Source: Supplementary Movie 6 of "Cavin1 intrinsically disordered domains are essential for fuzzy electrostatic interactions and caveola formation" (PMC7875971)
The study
Cavin1 works with the membrane protein caveolin-1 (CAV1) at caveolae, small pits in the plasma membrane. The authors delete or mutate Cavin1's three disordered regions (DR1 to DR3) and test the proteins in solution, on artificial membranes and in cells.

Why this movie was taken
It follows one mutant, DR3mut9, in live PC3 cells, a human prostate cancer line that has CAV1 but no cavins of its own. The mutant is Cavin1 residues 1-345, with the DR3 residues (311-345) altered except for the acidic ones (Asp/Glu). It carries GFP, so green shows where the mutant protein is. Photobleaching with a laser was used in this experiment; the bleached spot and the bleaching frame are not marked in the first or last frame. Single panel, one frame per 2 s, 305 frames, about 10 min. The number at top left is the frame number, not a time. Scale bar 5 µm.

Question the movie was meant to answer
Where is the mutant protein in the cell, and how do its bright GFP-positive bodies behave over time and after bleaching?

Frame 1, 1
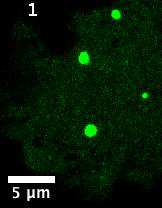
Cavin1 normally forms trimers through its helical regions and coats the cytoplasmic face of CAV1-rich membrane, where it helps CAV1 and lipids build caveolae. Other work shows that its acidic disordered regions, alternating with basic helical ones, support weak multivalent contacts, which can drive condensation into droplets. PC3 cells make CAV1 but no cavins, so CAV1 lacks its coat partner, and adding intact Cavin1 restores caveolae. Here the cell has only DR3mut9, which keeps the acidic residues of DR3 but alters the rest. The experiment asks whether that is enough to send Cavin1 to the membrane, and whether the assemblies it forms exchange molecules and flow.

At the start, the mutant is split between a faint, diffuse pool across the thin cell edge and four compact, very bright bodies. They measure roughly 0.7 to 1.4 µm, far larger than a caveola (about 60–80 nm), and no dense field of caveola-like puncta stands out. Three bodies are nearly round, as surface tension would make a liquid droplet, while one is slightly oval, perhaps deforming or recently merged. Cytoplasmic condensates are therefore likely, but round solid aggregates or protein on vesicles would look similar. Their saturated signal hides internal structure, so fusion and recovery after bleaching must decide.

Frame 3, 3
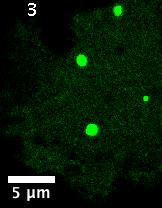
The bodies are each moving on their own through the cytoplasm, as unanchored particles would. Within about 4 s the one nearest the cell margin shifts roughly 0.45 µm, the oval one and the smallest about 0.3–0.4 µm, and the largest only about 0.15 µm. Their directions differ, so neither stage drift nor movement of the whole cell explains this. Steps this short, for bodies this large, suggest jostling in a crowded, cytoskeleton-filled cytoplasm, though two steps cannot exclude brief motor-driven or flow-driven movement. Stable caveolae at the surface usually move little, so the mobility favours cytoplasmic assemblies; protein-coated vesicles could move the same way.

The oval body keeps its shape, with length about 1.2 times width at the start and now, so it shows no relaxation under surface tension over these few seconds. No bodies have met or fused, and none has visibly lost its GFP signal, so exchange with the diffuse pool remains untested.

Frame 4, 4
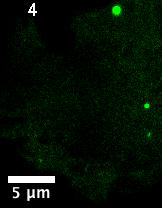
The laser has now destroyed the GFP fluorescence in the two large central bodies, almost certainly without dissolving them. Both vanish within a single frame step, and the diffuse mutant around them dims too. Dissolution should have raised the surrounding signal, and chance loss of focus would not remove two bodies and darken the cytoplasm between them. Dark DR3mut9 probably still fills both.

The diffuse pool is darkest at the two body positions, at about a tenth to a fifth of its earlier level, keeps about 40% between them, and fades gradually toward the unbleached side, which still loses some 10–30%. Two separate minima with such long gradients fit local bleaching of both bodies while soluble Cavin1 mutant molecules mix through the cytoplasm; scattered laser light may add to the spread.

The body at the cell margin and the smallest one keep their signal and serve as unbleached references. The smallest has moved about 0.7 µm, more than before, perhaps because bleaching lengthened the interval. A faint body below it probably drifted into focus. Neither bleached body has regained visible signal, so exchange with the diffuse pool is only now being tested.

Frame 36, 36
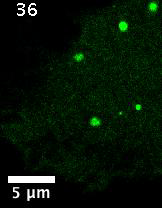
Both bleached bodies are refilling with fluorescent DR3mut9, so they exchange molecules with the cytoplasm. Over about 64 s they return as bodies of about 1 µm. Both become faintly visible 8–12 s after the bleach and are clear by about 25 s, the upper one brightening slightly faster at first and the lower one then catching up. Both keep brightening, but their summed signal is still less than half its value before the bleach, and they remain dimmer than the unbleached references. No bright body merged with them, so the signal must come from the soluble pool. This supports the earlier view that dark protein persisted and weakens the solid-aggregate explanation.

The diffuse pool evens out sooner, probably because soluble mutant crosses the cell quickly. The bodies lag, perhaps because a dilute pool must supply a dense phase or because entry and release are slow. They brighten throughout, without an obvious bright rim, suggesting rapid internal mixing, though blur limits this test. Exchangeable coats on vesicles remain possible.

The margin body has moved nearly 2 µm inward, and another bright body has entered view. No fusion is visible.

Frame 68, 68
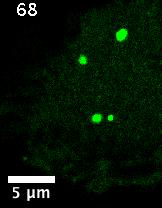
The two unbleached DR3mut9 bodies near the upper margin have fused into one, as liquid droplets do. The newcomer comes within about 1.6 µm of the margin body, fades out of focus, then returns to focus at frame 59 on its inward side, centres 1.4 µm apart. At frame 60 they join as a dumbbell about 1.9 µm long, and within 4 s this contracts to one cleft-free body of about 1.5 by 1.3 µm. Its area is close to that expected from their pooled volume. The long shape does not come back, so tumbling alone cannot explain the change. The body is still oval, about 1.6 by 1.2 µm, so rounding is incomplete, and saturation hides whether the contents mixed.

Both bleached bodies keep gaining fluorescent mutant. Their brightest parts nearly match the references, but their outlines stay smaller than before the bleach and their summed signal has reached only about 55% of its starting value; saturation makes even that an upper estimate. Much of their protein therefore exchanges within about two minutes, but some dark protein may stay behind, and the supplying pool is itself dimmer.

The smallest body has travelled about 3 µm to the lower bleached one, then lingers beside it without merging.

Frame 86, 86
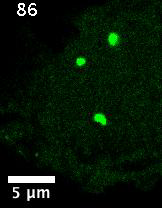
The smallest DR3mut9 body has now docked onto the recovered lower body, and the two behave as one joined particle. They are separate until frame 75, touch at frame 76 and then stay together while the small lobe swings around its partner, so this is a physical attachment rather than a chance overlap in projection. The joined length falls from about 1.9 to 1.55 µm within 4 s, as it would if a neck formed, but then holds near 1.6 µm. About 20 s after contact the pair is still two-lobed.

A watery droplet this size would normally round up much faster; purified condensates can fuse within about 2 s or less (PMC8514506). Either these condensates are viscous or partly gel-like, or they stick without fully merging, as coated vesicles might. Saturation hides whether their contents mix.

The large upper body also remains oval, about 1.5 by 1.25 µm, some 50 s after its two parts fused, with its long axis shifting between frames as if tumbling. Its dumbbell shape went within seconds, so here too the first step of merging looks quick and the last step slow. Exchange with the cytoplasm can remain rapid even when shape relaxes slowly.

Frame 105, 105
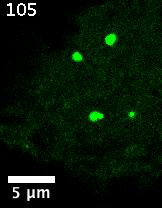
The docked DR3mut9 bodies are still attached but have not rounded up about 58 s after contact, so their coalescence is very slow or stalled. The small lobe rocks around its partner as the pair turns. The outline looks smooth at frames 100 and 102, but two lobes show at frame 101 and again from frame 103, still spanning about 1.6 µm. Such smooth moments are therefore changes of view.

The large upper body also lengthens to about 1.6 by 1.1 µm, then looks rounder while its axis keeps turning. Tumbling explains these swings better than steady relaxation, though some rounding is possible. Viscous condensates such as nucleoli can take this long to fuse; gel-like bodies or tethered vesicles remain alternatives.

A new small body enters from the cell interior, travels about 3 µm in 6 s, with nearly 2 µm of it in a single frame step, then nearly stops about 3 µm from the pair and drifts back a little. This run and pause suggests motor-driven transport or cytoplasmic flow rather than jostling alone.

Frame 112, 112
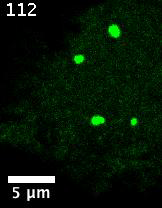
The DR3mut9 bodies are still jostling in the cytoplasm without completing a merger, so the contacts they have made look stable but slow or unable to relax. About 70 s after contact, the docked pair remains roughly 1.5 µm long. Its cleft looks shallow now, but it was clear again a few seconds earlier, so this is not yet a lasting change in the neck.

The large upper body looks nearly round for a few seconds, then oval again along a different axis within one frame step. Tumbling of a persistently elongated body fits this better than progressive rounding, although brief deformation by surrounding cytoskeleton is possible.

That body moves about 1 µm toward the upper cell margin while the others shift slightly the opposite way, so it moves independently of any stage drift. The small newcomer wanders about 1 µm and partly returns, staying some 4 µm from the pair. After its earlier run, this resembles confined jostling, with no sign of attraction between bodies at this distance.

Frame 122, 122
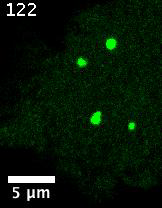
The largest DR3mut9 body is drifting back into the cell, undoing its earlier move toward the margin, which looks like wandering in a crowded cytoplasm. It covers about 1.4 µm in 20 s, nearly all in one direction. That is much slower than typical motor runs, so slow flow or cytoskeletal movement may bias it. It now lies about 3.7 µm from the bleached and recovered upper body, instead of 4.7 µm. Both keep separate outlines, so this is an approach, not a contact.

The large body stays oval and keeps turning, with a hint of a notch at frame 119, then appears nearly round, about 1.1 µm across, at the end. An elongated body seen end-on would look like this, but so would a droplet finishing its rounding. Earlier round spells reversed, so only persistence would favour relaxation.

The docked pair swings its narrow end around but remains tapered and about 1.6 µm long, some 90 s after contact. Its coalescence therefore still looks stalled or very slow.

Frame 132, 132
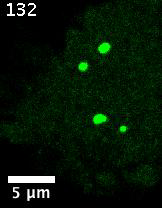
The DR3mut9 bodies are closing up in two pairs without touching, and those already joined still do not relax. Over 20 s the largest body continues inward, narrowing its distance to the recovered upper body from about 3.7 to 3 µm, mostly in the first 4 s. The small newcomer closes on the docked pair from about 3.9 to 2.7 µm, but backs away briefly before its last approach. This stop-and-go motion fits wandering, perhaps with some cytoplasmic flow; it is not evidence of attraction.

The largest body is oval again within 4 s and its axis keeps turning, so its round outline at frame 122 was probably an end-on view rather than completed fusion. About 110 s after contact, the docked pair still swings a tapered end and spans about 1.5 µm, supporting stalled or very slow coalescence.

The recovered upper body changes from ragged to round and evenly bright, probably by moving into focus, though some further GFP recovery is possible.

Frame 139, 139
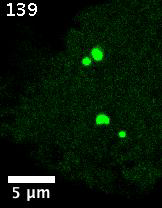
The largest DR3mut9 body has swung in beside the recovered upper body, bringing the second pair to the brink of contact. They stay about 3 µm apart for the first 6 s, then their centres close to about 1.4 µm over the next 8 s. The large body makes most of the approach, including a shift of nearly 1 µm in about 4 s. This burst looks like a brief push from cytoplasmic flow or a motor-linked structure, though a large random step is possible. A narrow dark gap remains, so they have not visibly fused.

The large body stays oval and flips its long axis again within single frame steps, fitting tumbling. The docked pair, about 125 s after contact, still spans 1.5 µm and shows a cleft on one side, so it has not rounded up; its flat edge may be movement during the scan. The newcomer shifts about 0.6 µm but stays 2.7 µm from that pair, giving no sign of attraction.

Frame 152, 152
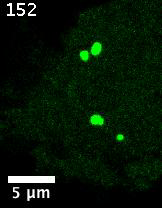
The largest DR3mut9 body and the recovered upper body meet repeatedly over about 14 s but keep coming apart, so their contact is weak or only apparent. They first separate slightly, then their outlines touch around frame 145. At frames 146 to 148 they look joined, with centres about 1 µm apart. A dark gap reopens at frame 149, closes for frames 150 and 151, and returns clearly by frame 152, at about 1.45 µm. Low-viscosity droplets in true contact would be expected to form a neck that pulls them together, so any contact here was blocked or too brief, perhaps because of a gel-like surface or a membrane. Alternatively, they passed at different heights, with blur and saturation bridging the gap.

This contrasts with the earlier pair near the upper margin, which became one cleft-free body within seconds of joining.

The docked pair also differs: it remains attached about 150 s after contact, still two-lobed and roughly 1.5 µm long. The newcomer drifts away from it, to about 3.1 µm, again showing no attraction.

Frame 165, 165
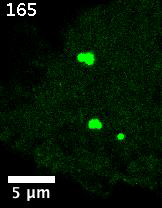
The largest DR3mut9 body and the recovered upper body come back together and this time stay joined, so their earlier parting was a pause between contacts rather than a permanent rejection. They close from about 1.4 µm between centres to an apparent contact by frame 154, within 4 s, mostly through movement of the large body. A deep cleft shows around frame 156, but the outlines stay connected. They remain joined for about 22 s in all, with centres only about 0.8 µm apart. The joined length falls from about 2.5 µm when their outlines first meet to near 2.05 µm, then holds.

This shortening and the shallower cleft fit a growing neck, as in early coalescence, but rotation and saturated signal could also fill it in. The joined particle is still two-lobed, so fusion is incomplete at best. Repeated meetings may reflect weak stickiness, or confinement by surrounding cytoskeleton.

The docked pair also keeps two lobes and spans about 1.5 µm, nearly 3 min after contact, further supporting stalled or very slow merging. The newcomer stays about 3 µm away.

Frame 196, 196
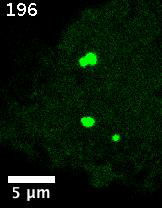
The second pair of DR3mut9 bodies has become a stable attachment that does not progress toward a sphere. The largest body and the recovered upper one stay joined for the whole 62 s, nearly 85 s in all. They turn early on and then rock as a single particle, which argues against bodies merely overlapping at different heights. Two lobes and a waist persist, with about 0.8 µm between lobe centres and a length of 2.0–2.1 µm, so the shallower cleft I read as a possible growing neck has not led to further merging.

The docked pair, about 4 min after contact, changes between pear-shaped, blunt and smoothly oval views. It ends without an obvious cleft but is still about 1.5 by 1.2 µm. It has thickened slightly without getting shorter since it first docked. Slow relaxation is possible, though earlier smooth spells reversed, and continued uptake of fluorescent mutant would also thicken its outline.

Very viscous or gel-like condensates fit best, since the bleached bodies still exchanged DR3mut9; tethered coated vesicles remain possible. The newcomer drifts slightly farther from the docked pair, to about 3.4 µm.

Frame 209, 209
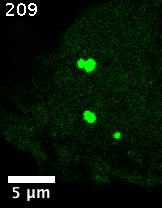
The joined DR3mut9 bodies keep turning without rounding up, so attachment still outlasts any visible relaxation. The upper pair, joined for about 100 s, shifts roughly 0.5 µm inward and swings by some 35°, mostly within one 6 s stretch. Both lobes move together and the waist becomes clear on both sides by the end. Lobe centres remain about 0.9 µm apart and the whole about 2 µm long, much as before, so the sharper waist is more likely a new view than a neck coming apart.

The docked pair, nearly 4.5 min after contact, shows its notch again at frame 200 and later tapers. It is still about 1.5 by 1.2 µm, so its smooth outline at frame 196 was not lasting relaxation.

The pairs drift toward each other, from about 6.6 to 5.5 µm, while the newcomer stays about 3.5 µm from the docked pair. Local cytoplasmic movement probably explains this better than attraction. Stiff, sticky condensates or tethered vesicles both remain possible.

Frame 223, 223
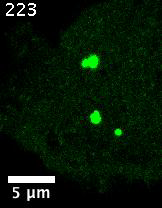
Both joined DR3mut9 particles keep turning as units without rounding up, so the attachments look mechanically stable and their relaxation stalled or very slow. The upper pair, about 130 s after joining, rocks one way and then swings back by some 40° within about 10 s. It still has a waist, lobe centres about 0.9 µm apart and a length near 2 µm. The smaller lobe has not visibly been absorbed by the larger.

The docked pair, nearly 5 min after contact, swings its narrow end by roughly 45° within 6 s, in the opposite sense to the upper pair. It is still about 1.5 by 1.2 µm, and its brief oval view near frame 216 reverses. Independent turning fits local pushes from the cytoplasm.

The two pairs separate again, from about 5.5 to 5.9 µm, so their earlier approach was not sustained. The docked pair instead moves toward the newcomer, narrowing that distance from 3.5 to 2.8 µm, mostly in the last 10 s. Similar approaches reversed before, so this is not evidence of attraction.

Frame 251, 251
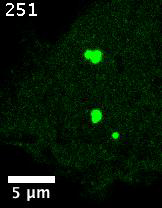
Neither joined DR3mut9 pair rounds up over another 56 s, so the contacts are long-lived and relaxation is very slow or arrested. The upper pair, about 3 min after joining, pivots until its smaller lobe lies on the marginward side, then partly swings back. It keeps its waist, lobe centres 0.8–0.9 µm apart and a length of about 1.9 µm.

The docked pair, nearly 6 min after contact, turns mostly in one direction, its narrow end sweeping roughly half a turn. A notch shows again on the way, and it remains about 1.5 by 1.2 µm. Free turning without a change in size argues against firm anchoring, and fits a stiff, sticky particle; tethered coated vesicles remain possible.

In the last 10 s the upper pair shifts about 1 µm toward the upper margin while the docked pair barely moves, widening their separation to about 6.3 µm. Local cytoplasmic movement or a cytoskeletal push probably drove this. The newcomer stays within about 2.6–2.9 µm of the docked pair without joining it.

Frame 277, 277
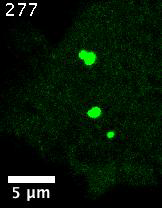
Attachment still outlasts any shape relaxation: both joined DR3mut9 particles move and turn as units for another 52 s without rounding up. The upper pair, nearly 4 min after joining, swings by roughly 40° within 8 s, shifts about 0.5 µm marginward, then largely returns. It keeps its waist, lobe centres 0.85 µm apart and a length near 2 µm. The docked pair, more than 6.5 min after contact, shows its notch again and ends oval, still about 1.5 by 1.2 µm.

This time the two pairs rock in the same sense, both reversing near frame 268, which could reflect shared cytoplasmic shear, though chance is possible. My earlier reading of independent turning therefore may not always hold.

The cell edge nearest the docked pair withdraws slightly, while diffuse mutant brightens in a small protrusion there, probably as cytoplasm thickens or enters focus. The newcomer wanders 2.9–3.3 µm from the docked pair, showing no lasting approach.

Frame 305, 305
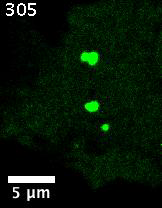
To the end of the movie, the joined DR3mut9 bodies hold together without becoming round, while the cell around them slowly changes shape. The upper pair, joined for about 5 min, swings briefly near frame 286 and then barely turns. It keeps its waist, with lobe centres 0.8 µm apart. The docked pair, over 7.5 min after contact, is still tapered. Its ratio of length to width has drifted down from about 1.5 to 1.3 since docking, but it thickened without shortening, so uptake of fluorescent mutant may contribute as much as slow relaxation.

The upper margin spreads outward by about 1–2 µm, while the protrusion near the docked pair retracts by about 1 µm. The docked pair and newcomer shift 0.7–1 µm inward, the same way as that retracting edge, but the upper pair hardly follows. This suggests local cytoplasmic flow or contraction rather than stage drift.

Overall, the mutant persists as a diffuse pool and mobile cytoplasmic bodies, with no obvious field of caveola-like puncta. One early pair fused within seconds, yet the later contacts stalled after a quick first step. Partial recovery after bleaching shows exchange, so viscous or gel-like condensates fit best; coated vesicles remain possible.

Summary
DR3mut9 lacks normal DR3 sequence apart from its acidic residues. In this PC3 cell, which has no other cavins, it stays divided between a diffuse cytoplasmic pool and a few mobile bodies about 0.7–1.5 µm across. At frame 4 (about 6 s) the laser bleaches two bodies and dims the pool around them. Both reappear faintly within 8–12 s of the bleach. By frame 68 (about 2.2 min) their brightest parts nearly match unbleached bodies, but their summed signal is only about 55% of its starting value, and the upper one levels off near 65% by frame 105. No bright body joined them by frame 68, so the soluble pool must have supplied that signal.

The bodies wander separately and sometimes meet. Two unbleached bodies fuse near the upper margin at frames 60–62 (2 min): a 1.9 µm dumbbell becomes one cleft-free oval within 4 s. The smallest docks on the lower bleached body at frame 76 (2.5 min). The fused body touches the upper bleached one on and off from about frame 145, parts from it by frame 152, then stays joined from frame 154 (5.1 min). Both later pairs shorten within seconds of contact, then turn as units and remain elongated to frame 305 (about 10 min). Viscous or gel-like condensates fit best.

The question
The movie answers this partly. Location is fairly clear: the mutant is diffuse and in large mobile bodies, with only a few faint, passing puncta (frames 1, 132, 305). In the same study's movie of intact GFP-Cavin1 in PC3 cells, small puncta crowd the cell. Without a CAV1 or membrane marker here, some membrane binding cannot be excluded. Exchange is clear but incomplete within the movie (frames 4, 36, 68); saturation prevents measuring the full extent or internal mixing, and the supplying pool is also about a sixth dimmer than before the bleach. Behaviour over time is mixed: one liquid-like fusion (frames 59–63), then two attachments that stay two-lobed or oval (frames 86, 209, 305). Condensates are likely, but exchangeable coats on vesicles remain possible.

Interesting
1. Merging starts quickly and then stalls. All three joinings shorten within seconds, and one loses its cleft, yet even that body stays oval for over 2 min and the docked pair for more than 7 min. Bleached bodies meanwhile regain half their signal in about 2 min. This could mean a gel-like network with mobile molecules, or coated vesicles. I am confident of the mismatch, less so of its cause. Unsaturated half-bleaching, 1,6-hexanediol (imperfectly specific) and correlative electron microscopy would help.

2. The first meeting of the upper pair ended in separation; the second lasted. In the same study's movie of a mutant lacking DR3, treated with nocodazole, droplets also touch and part. Contact may need time or a particular surface patch, or the first may have been overlap at different heights. My confidence is low to moderate. Fast three-dimensional imaging of many encounters would test it.

3. Bodies mix wandering with bursts, such as the newcomer's 3 µm in 6 s before frame 105, and late in the movie two shift with a retracting edge. Motors, cytoplasmic flow or contraction could drive this. I am fairly sure of the movement but not of its source. Tracking with nocodazole, actin or myosin inhibitors, and inert tracer particles could separate these.

